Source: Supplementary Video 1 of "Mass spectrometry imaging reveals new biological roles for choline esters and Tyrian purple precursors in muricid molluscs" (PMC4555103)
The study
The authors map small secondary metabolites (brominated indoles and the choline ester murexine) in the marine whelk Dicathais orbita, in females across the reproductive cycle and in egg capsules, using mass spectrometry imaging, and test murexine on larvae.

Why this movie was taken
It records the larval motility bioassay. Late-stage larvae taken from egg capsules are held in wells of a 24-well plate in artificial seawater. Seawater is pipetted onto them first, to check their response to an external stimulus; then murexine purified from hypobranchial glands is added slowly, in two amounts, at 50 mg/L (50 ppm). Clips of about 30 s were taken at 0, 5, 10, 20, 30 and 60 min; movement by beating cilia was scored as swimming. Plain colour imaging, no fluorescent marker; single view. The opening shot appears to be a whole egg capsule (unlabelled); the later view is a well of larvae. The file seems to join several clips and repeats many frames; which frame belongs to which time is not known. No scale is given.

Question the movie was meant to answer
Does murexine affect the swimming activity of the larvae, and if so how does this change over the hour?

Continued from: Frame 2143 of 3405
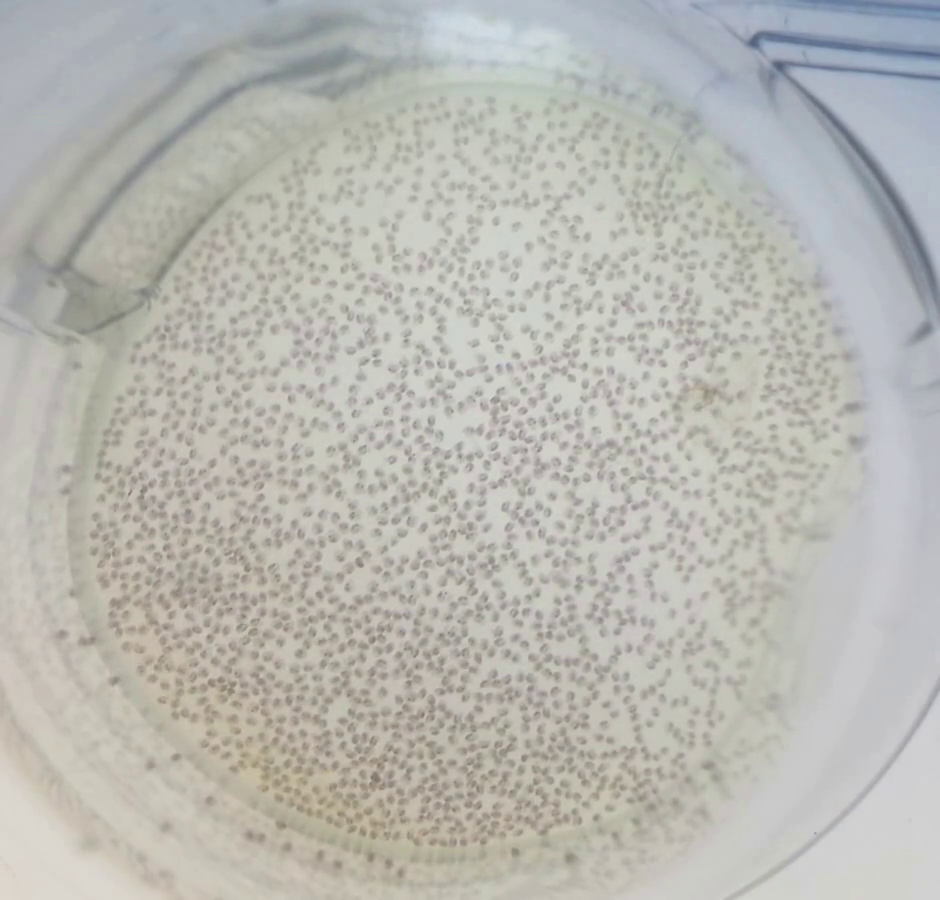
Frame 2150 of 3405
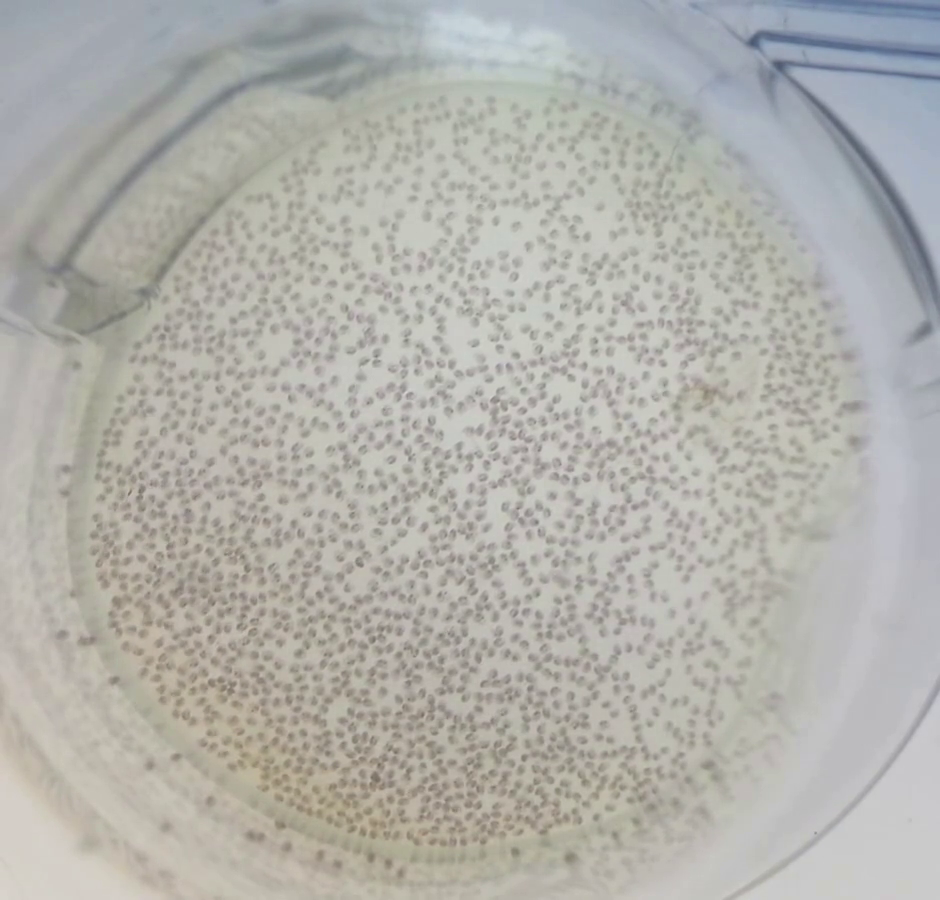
The larvae are almost motionless over this very short interval, and the stillness now includes the crowd along the wall. Larvae there keep the same neighbours, the small bare patches and gaps persist, and the tight knots stay in place. Over an equally short stretch earlier, this crowd seemed to reshuffle, so its quiet now hints that fewer larvae are driving themselves with velar cilia. It also means the split into a still majority and a shifting crowd is not evident here.

Most bodies probably rest on the bottom with the velum withdrawn or its cilia slowed. If murexine is present, action on cholinergic receptors in velar muscle, or in nerves controlling the cilia, could produce this. However, the interval is brief, and repeated or compressed frames can hide small movements. With no visible dose or fresh stimulus, complete arrest, its cause and its reversibility remain unsettled.

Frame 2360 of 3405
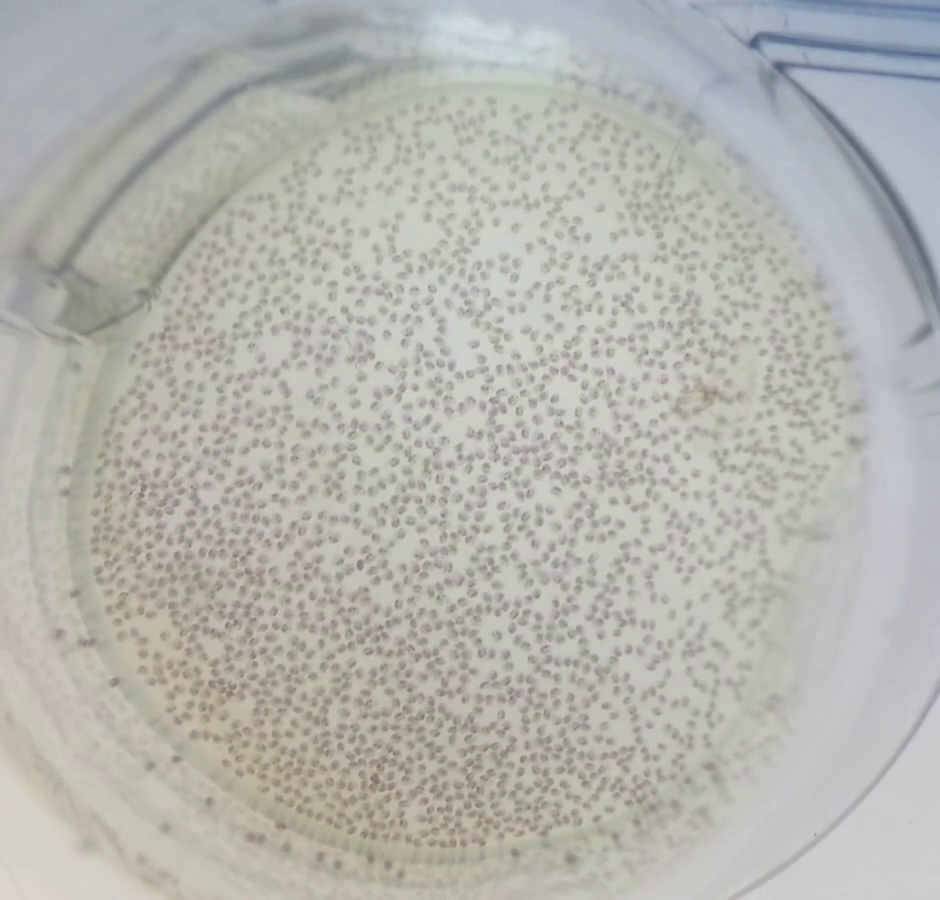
The larvae remain almost immobile, having reached a steady low level of activity rather than complete arrest. About 98% hold position over any six frames, and roughly 70% still have a body in the same place after more than 200 frames. The decline in movement has levelled off.

What movement is left is slow and local. Along the wall, bare patches open, partly refill and open again, and a new gap forms farther up the crowd; a scatter of larvae in the middle creep too. A few animals may still beat their velar cilia weakly, although weak circulation along the wall could carry inactive ones. Two tight knots keep their places, and on the side away from the crowd neighbours and gaps hardly change.

Most larvae probably rest on the bottom with the velum withdrawn or its cilia slowed. If murexine is present, this is strong but incomplete suppression, with residual movers perhaps less sensitive or less exposed. No fresh stimulus is given here, so their responsiveness is untested.

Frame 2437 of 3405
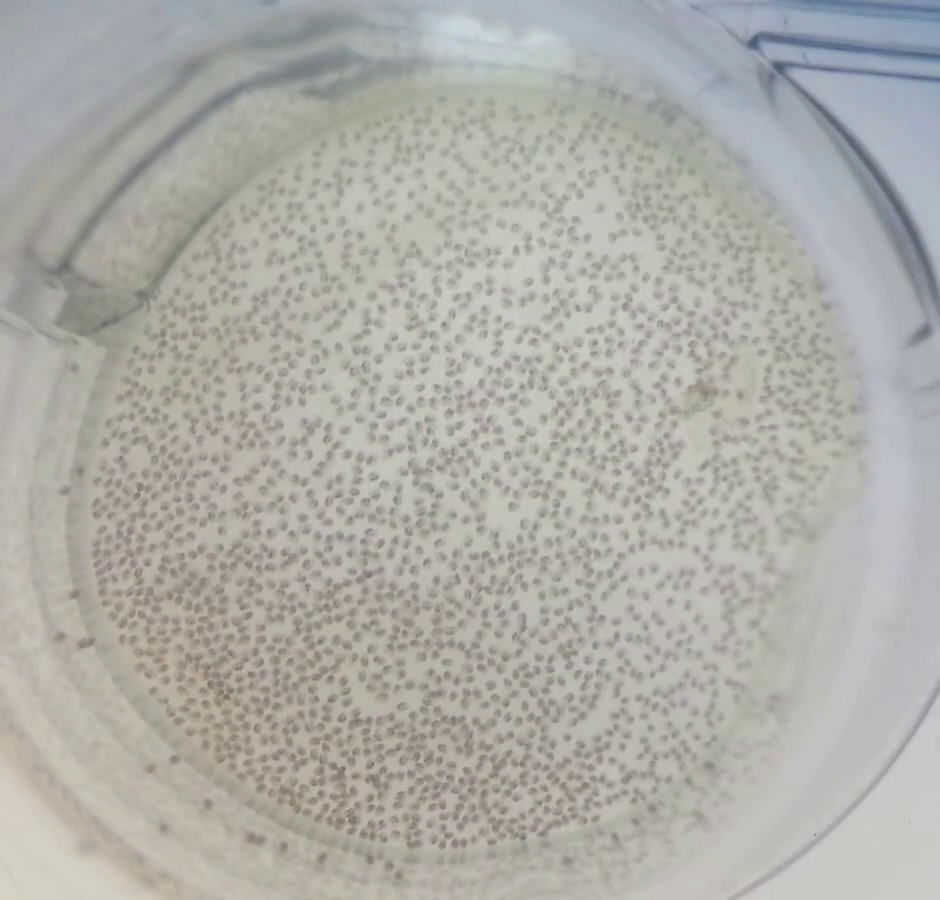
The larvae have rearranged across the well by the 5-minute time point, so many could still move, or be moved, after the previous clip. The title card marks a jump in time, probably counted from murexine addition, which would make the earlier clip the start of exposure. The old gaps in the middle are replaced by new ones, and the former neighbours can no longer be matched. That weakens my reading that the central animals had settled for good: they may only have paused, or beaten their velar cilia slowly enough to look still. Handling or water movement during the unfilmed minutes could also have shifted inactive larvae, and the pale clump near the opposite wall has changed shape too.

The crowd stays on the same side of the well and at least one tight knot persists there, so dispersal is still incomplete. Murexine could already be dulling ciliary or velar control, but this opening view gives a position, not a speed. Motion within this clip is needed to judge swimming.

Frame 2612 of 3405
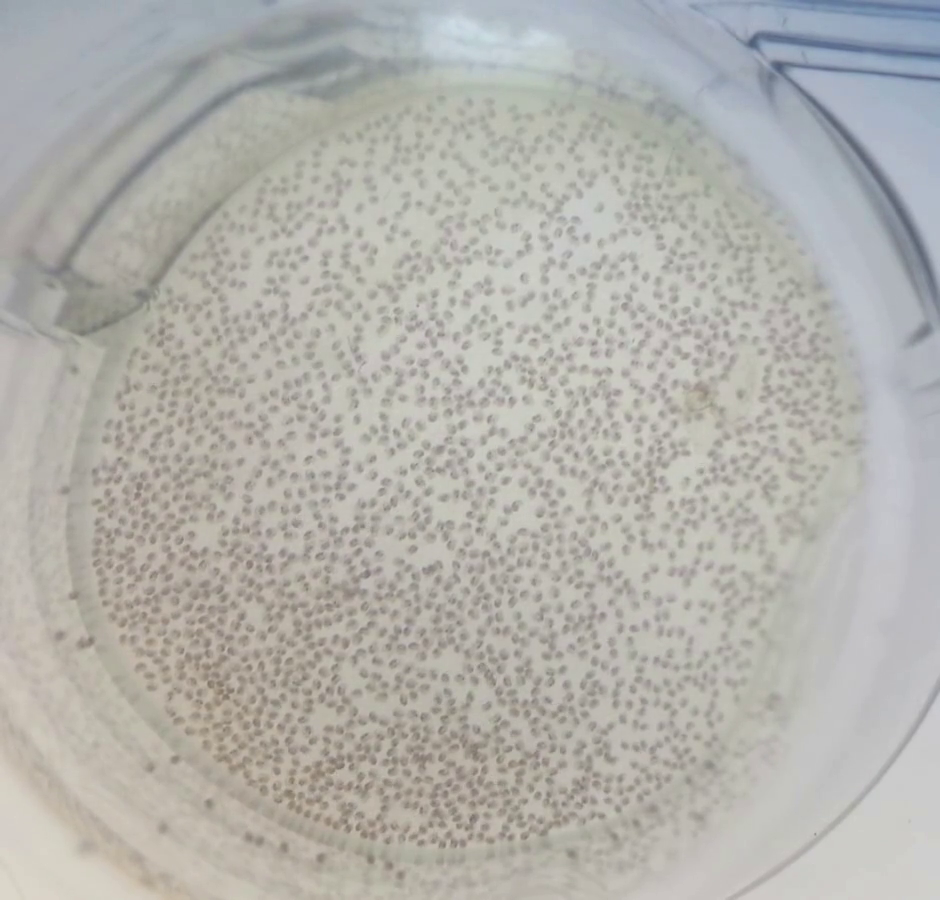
The larvae are still strongly suppressed at 5 minutes, although a little more movement shows than at the end of the previous clip. About 94% hold position over six frames, against about 98% then and 15–20% in untreated larvae. Over most of the clip, roughly half still have a body in the same place, so the slow movement does add up.

The movers are a minority in patches, mainly toward the wall on the crowded side and near the centre, where an open pocket is broken up by entering larvae and other gaps appear. Larvae on the sparser side hardly move, and at least one tight knot holds its place. No pipetting is seen, so velar cilia beating weakly in some animals probably cause the creeping, although slow circulation could carry quiet ones.

If the drug is acting, this fits near-complete but uneven loss of swimming. The slight increase could be the first return of movement, disturbance from handling, or a different playback speed, so it should not be read as recovery.

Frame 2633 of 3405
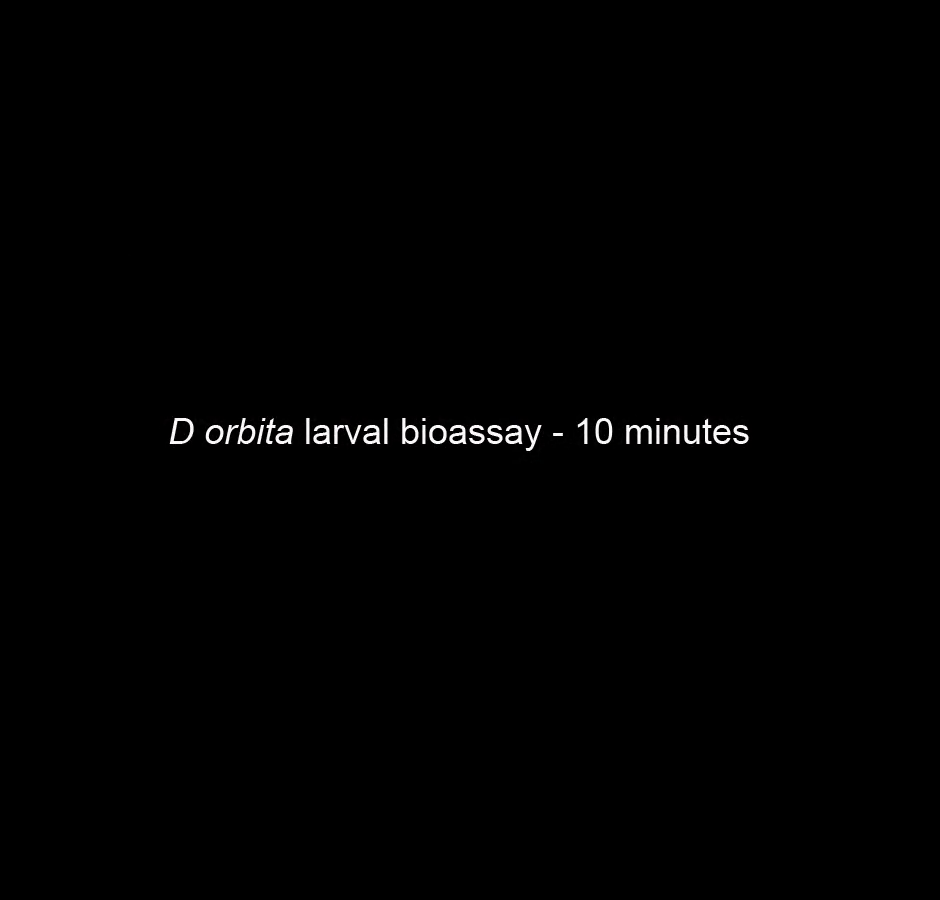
The larvae show no abrupt change in the last moments of the 5-minute clip. They remain spread across the well, still denser toward the same wall, and some neighbours in the sparser part seem to shift slightly before the scene fades. Those small changes fit velar cilia still beating, but a slight camera shift and the fade make them weak evidence, so they neither strengthen nor overturn the reading of partial activity at 5 minutes.

The record now jumps to 10 minutes, so whatever the larvae do in between is unseen. If murexine has been added, the longer exposure should give it more time to mix and reach cholinergic receptors in velar muscle or in the nerves controlling the cilia. Progressive quieting would then leave neighbours and gaps fixed throughout the next clip, whereas continued reshuffling without pipetting would favour persistent swimming.

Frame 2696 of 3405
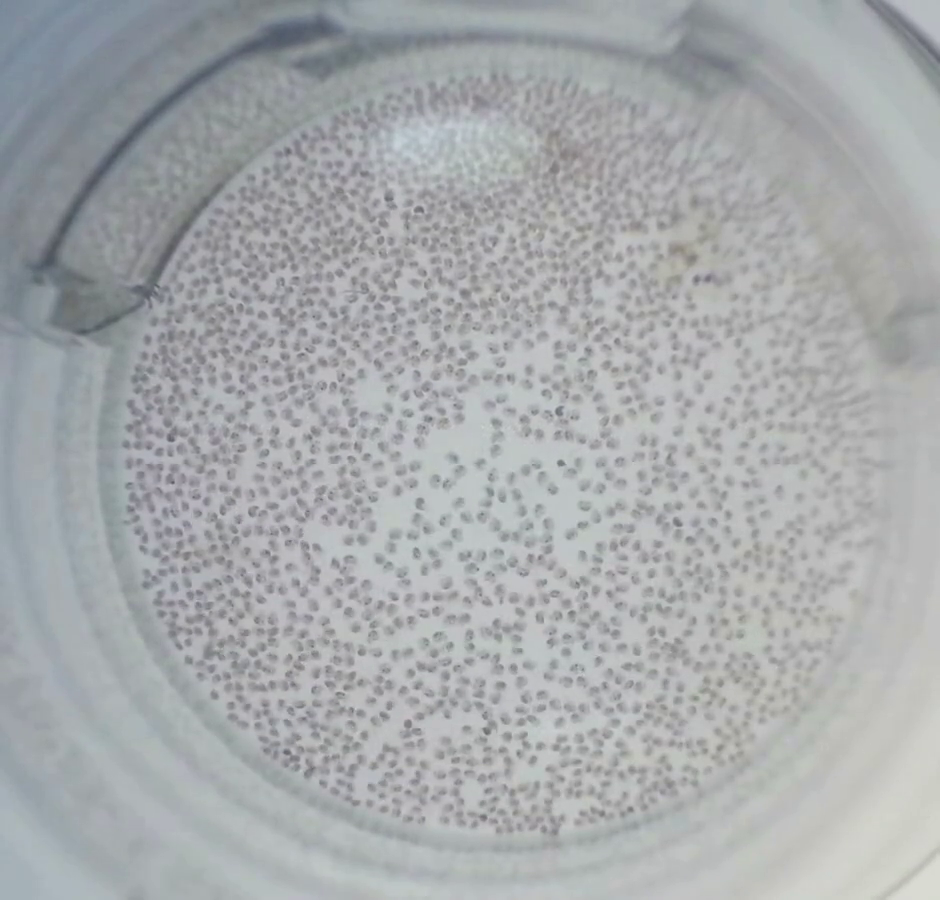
The larvae have spread more evenly by 10 minutes, so the population was moved or moved itself during the unfilmed interval. They now form a broad, loosely spaced ring around a sparser centre, with somewhat more animals toward the wall. The one-sided crowd is much less marked, and its tight knots are no longer obvious, so those animals were probably not permanently stuck together.

Most bodies are compact, separate and similarly sharp, with little overlap outside the blurred margins, as if many lie near one depth. That could mean larvae have sunk to the bottom as murexine, if present, relaxes the velum or disturbs nervous control of its cilia. Continued swimming could equally have spread them, as could handling or circulation between clips, and focus can favour one layer. The gaps barely change as the clip fades in, but that is too brief to show arrest.

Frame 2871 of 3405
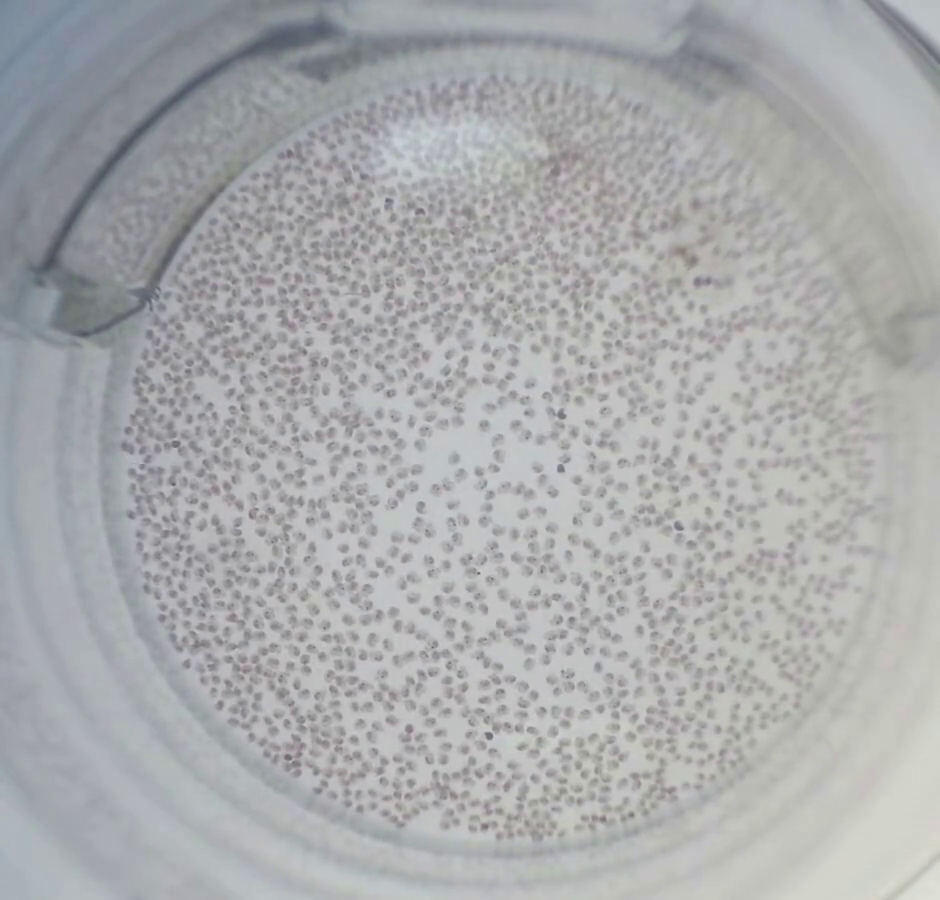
The larvae are still largely immobile at 10 minutes, with only slow creeping. In the half of the well where the picture is continuously refreshed, about 95% hold position over six frames, as at 5 minutes and far above the 15–20% of untreated larvae. The other half of the picture is frozen by the video encoding for much of the clip, so its apparent perfect stillness, and the sudden filling of the lower part of the central gap when it updates, are not events in the well.

Over the whole clip the creeping does add up: only about two fifths of larvae still have a body in the same place at the end, and the central gap is partly redrawn. Pale larvae change places around a few darker bodies, including two beside the gap that never move. The dark ones are probably withdrawn, dead or stuck, or some may be debris. The paler ones probably creep weakly on velar cilia, although slow circulation could carry quiet animals.

If murexine is present, this fits sustained, near-complete suppression of swimming rather than full paralysis of every animal.

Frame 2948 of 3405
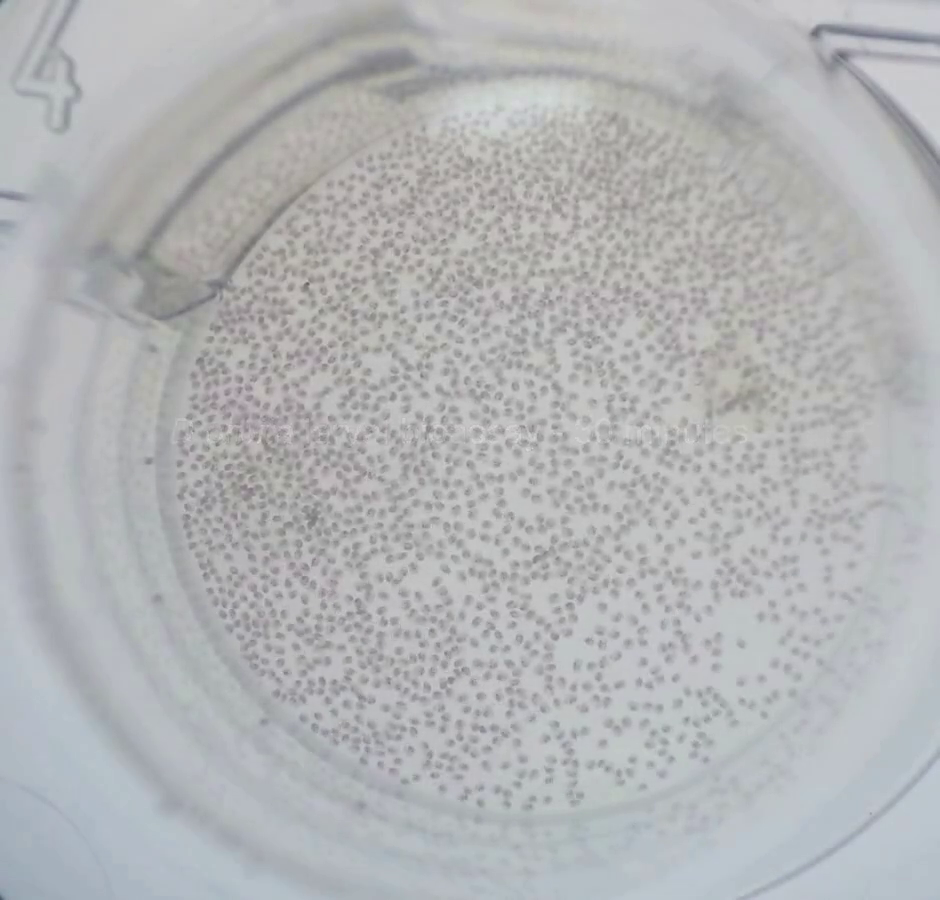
The larvae have again been redistributed by 30 minutes, and more of them are now moving. The former central gap is filled, and a new sparse patch lies off-centre near the wall. The rearrangement happened off camera, in the roughly 20 minutes skipped between clips, so it could reflect velar swimming, drift of weakened animals, or plate handling.

As the clip fades in, about a fifth of the larvae already leave their places within six frames, where only about one in twenty did in the 10-minute clip. The rest hold position, separate and mostly sharp, as if lying near one depth with the velum withdrawn or its cilia slowed. The wider view makes each body a little smaller, which is not shrinkage and would if anything hide movement.

This may be the beginning of recovery, if murexine has been diluted, broken down or has lost its hold on its receptors. The opening moments are brief, and movement through the rest of the clip must confirm it.

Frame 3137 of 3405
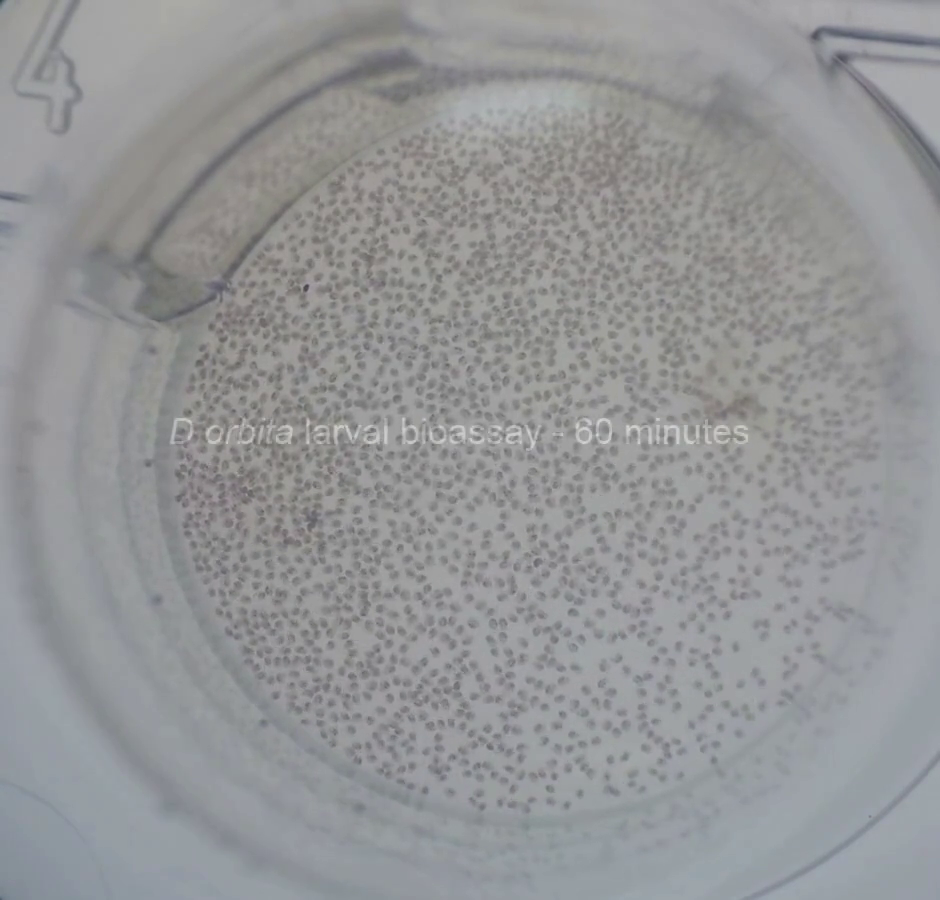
The larvae are clearly more active at 30 minutes than at 5 or 10, so swimming is returning in part of the population. Throughout the clip about 81% hold position over six frames, leaving nearly a fifth on the move at any moment against about one in twenty earlier, and by the end only about a fifth of positions are still occupied as before. The sparse patch near the wall shrinks gradually as larvae move in from its edges, and gaps and neighbours change across the centre as well.

Moving larvae are scattered among still ones and neighbours do not travel together, so velar cilia of individual animals are the likelier driver, although slow circulation could add to it. No pipetting is visible. A dark cluster and a lone dark body near the opposite wall hold their places as others pass; these are probably settled, stuck or dead animals, or debris.

If murexine caused the earlier quieting, it is wearing off unevenly, which argues that most quiet larvae had been paralysed and not killed. Playback speed may differ between clips, so the size of the change is less certain than its direction. The 60-minute title now appears over nearly the same view and says nothing yet about that time.

